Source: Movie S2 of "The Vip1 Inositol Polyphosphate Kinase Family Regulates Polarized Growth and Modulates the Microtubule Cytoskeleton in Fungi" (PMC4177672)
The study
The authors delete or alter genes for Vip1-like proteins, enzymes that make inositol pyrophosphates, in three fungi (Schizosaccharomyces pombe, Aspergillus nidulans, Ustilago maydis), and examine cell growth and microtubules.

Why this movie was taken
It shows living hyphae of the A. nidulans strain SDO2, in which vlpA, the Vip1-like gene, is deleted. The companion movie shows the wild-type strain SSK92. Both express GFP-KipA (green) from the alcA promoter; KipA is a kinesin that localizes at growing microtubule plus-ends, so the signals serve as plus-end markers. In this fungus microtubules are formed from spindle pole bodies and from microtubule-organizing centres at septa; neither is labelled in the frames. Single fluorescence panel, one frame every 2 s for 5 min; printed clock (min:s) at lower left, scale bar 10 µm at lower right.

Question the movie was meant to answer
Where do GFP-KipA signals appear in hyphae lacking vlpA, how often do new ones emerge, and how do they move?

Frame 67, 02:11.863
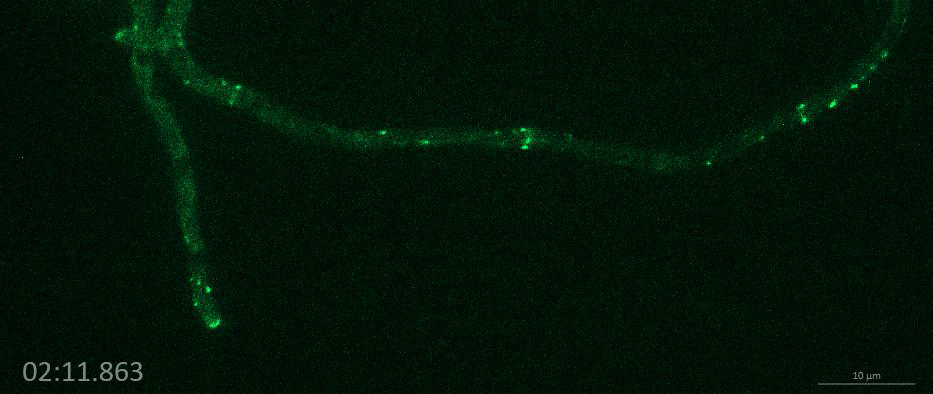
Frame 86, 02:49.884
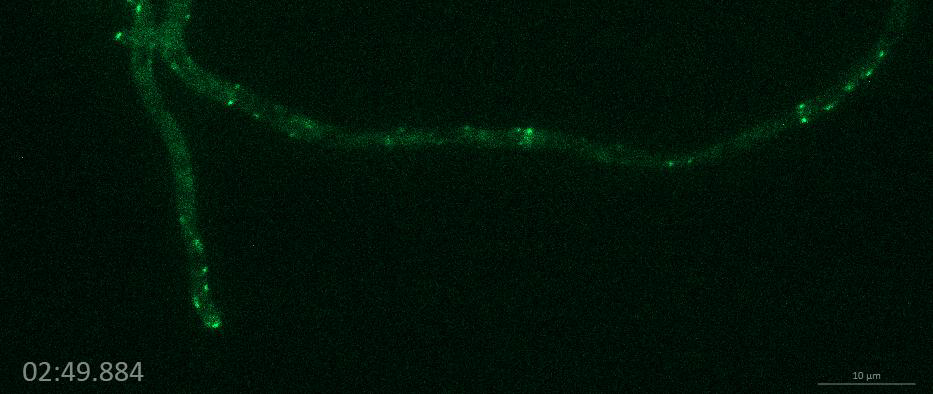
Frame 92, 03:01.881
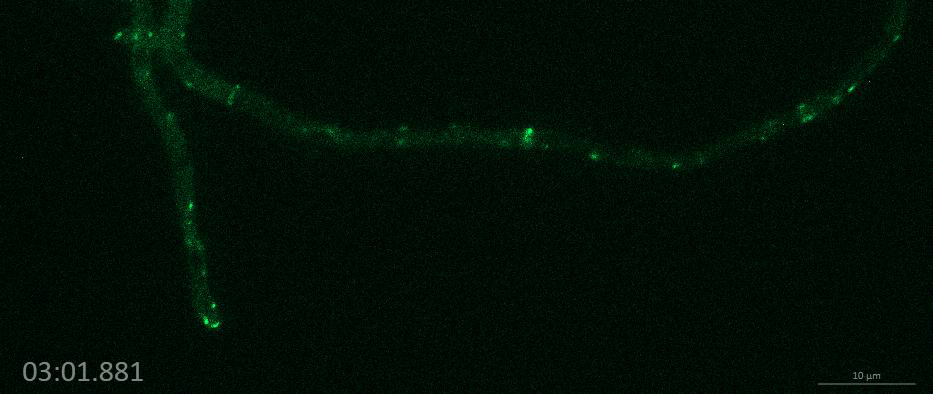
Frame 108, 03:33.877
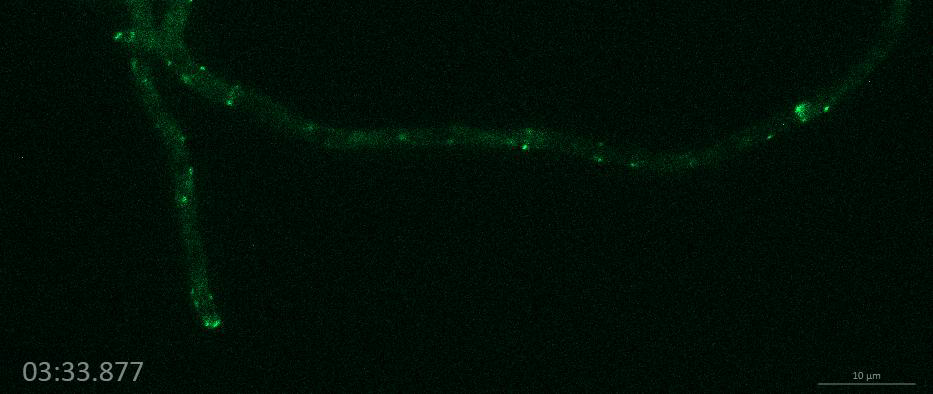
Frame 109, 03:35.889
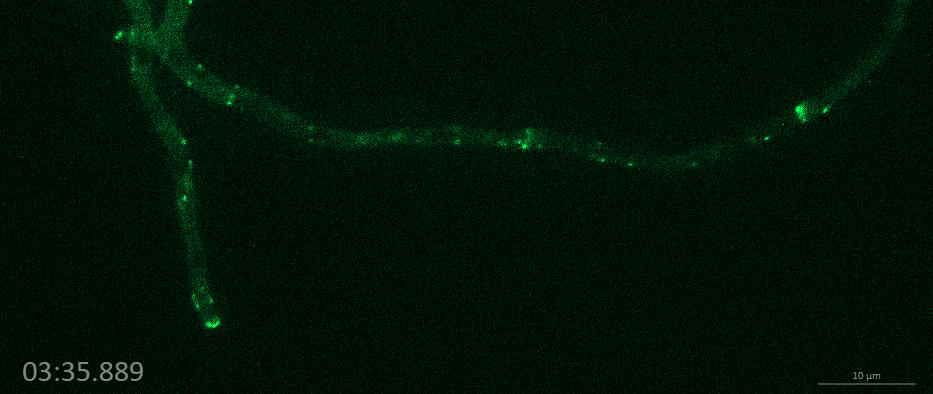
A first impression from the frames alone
Inbound and outbound plus ends use opposite edges of the hypha, like two lanes, near the branch-side septum. Seen: spots leaving the septum toward the branch mostly lie along the edge away from the short hypha (frames 65-78, 99-112). Spots approaching it from the branch mostly lie along the edge facing the short hypha (frames 73-86, 99-108, 116-121, 138-142). At frames 73, 99-103 and 109-112 both lanes are visible at once. There is at least one exception: an end arrives along the outbound edge at frames 125-129. The notes treat these as separate events. Inference: new microtubules may grow along older ones or stable cortical bundles, so each edge keeps a preferred polarity. The septal edge that brightens most often is also the inbound one. Chance with few spots, or a tilted focal plane, could also explain this.

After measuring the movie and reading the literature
Apparent traffic lanes in a fungal hypha
Beside one cross-wall of one mutant fungal hypha, all seven growing microtubule ends seen along one wall head to the cross-wall, but the opposite wall carries both arrivals and departures, so two separate lanes are not supported, and why the one wall is one-way is untested.

In Aspergillus nidulans hyphae, microtubules start at nuclei (spindle pole bodies) and septa, and GFP-KipA marks their growing ends. The first reader proposed that near the branch-side septum, departing and arriving ends use opposite edges.

The two-lane rule fails the tests that could be run; labelled tubulin and z-stacks, which would decide the mechanism, are not available. I straightened the hypha and made a kymograph for each edge. On the edge facing the short hypha 7 of 7 ends grow toward the septum. The other edge is mixed: it has the only two departures (frames 63-87, 93-122) but also two bright arrivals (36-57, 114-132) and perhaps a faint third. The second departure starts mid-septum. The association is within chance in the reader's window (p=0.40) and over the movie (p=0.11); adding two ends that start beside the nucleus gives 0.02, at a site picked by eye.

Nor does the rule recur. Edge and direction are not significantly associated in eight segments of this hypha (p=0.17), three of the short hypha (0.27) or nine of the wild type (0.85). The tracker missed many ends and the mutant statistic lies above its null mean, so a weak preference remains possible. Single one-way edges occur in the wild type too, and other edges reverse within minutes. Curvature does not predict edge use overall, though two curved segments have a much busier outer edge.

What makes the one edge one-way is untested. I favour few ends with separate starting points plus chance. Three of six lower arrivals with a visible start begin by the nucleus between branch and septum without an earlier trace, but a fourth seems to continue from beyond it, two start far away, and even four of six would not exceed chance (p=0.11-0.20). So nuclear origin is an inference. A lasting bundle on that edge fits the same seven tracks. Rim brightness rises at most arrivals on that side, judged by eye.

The paper's Fig. S6C almost certainly shows this same septum: 9 of 10 of its branch-side arrivals and both departures match my times. Its kymograph is collapsed across the width, and the text does not mention edges. Opened related papers report two-way ends in distal Neurospora hyphae, a single special bundle per A. nidulans compartment and mixed-polarity bundles in Ustilago. What is left as new is one inbound-only edge at one septum, seven ends, in one mutant hypha; no claim about mutants or hyphae in general follows.

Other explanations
(1) A persistent polar bundle on the lower edge only: about 30%. For: 7 of 7 inbound at the same y, one track passing the nucleus, successive starts about 20 frames apart (65, 83, 106). Against the two-lane version: upper edge mixed. Tubulin unlabelled, so undecided; not exclusive of a repeated nuclear source.
(2) A true two-lane rule: about 5%; it failed tests a-c, but a weak preference is not excluded (mutant statistic 24.7 vs null 19.5+-5.3, p=0.17).
(3) Curvature pressing ends to the convex wall: rho 0.05 (p=0.60) mutant, 0.04 (p=0.67) wild type. Not supported overall, but in two curved segments the lower (convex) edge is much busier (11 vs 2 and 21 vs 2, a check at first threshold; 10 vs 1 and 16 vs 2 at the second), so a local effect on edge use is possible. Curvature here also makes the lower edge convex. About 10%.
(4) Tilted focal plane: bright ends occur on both edges in the same frames here (73, 99-112), so it does not create the pattern; it may hide ends elsewhere, including outbound ends on the far side.
(5) Drift or bleaching: drift <=0.3 px; mean level falls 28.8 to 15.1, which does not select an edge.

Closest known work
Nearest: PMC4177672 (source; opened): same septum, same events, collapsed across width. Left as new: only that 7 of 7 lower-edge ends are inbound at this one site.
PMC3741187 (Neurospora EB1 MTB-3-GFP; matching passages opened): plus ends run both ways in distal hyphae and at the cortex, accumulate around nuclei and at the septal pore; no edge-by-direction sorting in those passages.
PMC3282709 (A. nidulans UncA; opened): rigor UncA labels mainly one bundle per compartment, so a distinct bundle can exist; no plus-end direction by edge.
PMC4148197 (review; opened): in U. maydis endosomes move mostly on bundles of anti-polar microtubules, mixed polarity in one bundle.
PMC3967960 (A. nidulans EB1/NIMA; opened): EB1 comets move toward the tip; no lanes.
PMC545884 (KipA, 2005): tried, not in the open collection, not read.

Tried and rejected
Automatic tracking at two thresholds with label-shuffle lane test: long hypha p 0.17/0.15, short 0.27/0.47, wild type 0.85/0.80. At this site it found 6 of the 11 clear septum-linked tracks as edge tracks, so recall is limited.
Power: simulated rules with side matching direction 70-80% of the time gave 0.83-1.00; with 60% of tracks kept still 1.0, but for rules of about 80% or more effective matching. Both use idealised margins; two real segments have nearly all ends on one edge and add little. Wild-type power was not simulated.
Tracking-free energy by edge and third: mixed and flipping (520-610 upper -0.83, -0.38, +1.00), but with persistent one-way edges too (127-225 lower -0.39, -0.52, -0.82). This energy measure gives the site's lower edge only +0.42, and upper 0.00, so it is softer than 7 of 7. Direction control: 21 tipward vs 2 near the short-hypha tip.
Nuclear-origin test: not significant. My earlier confidence in that source was lowered because of it. Curvature: not supported.

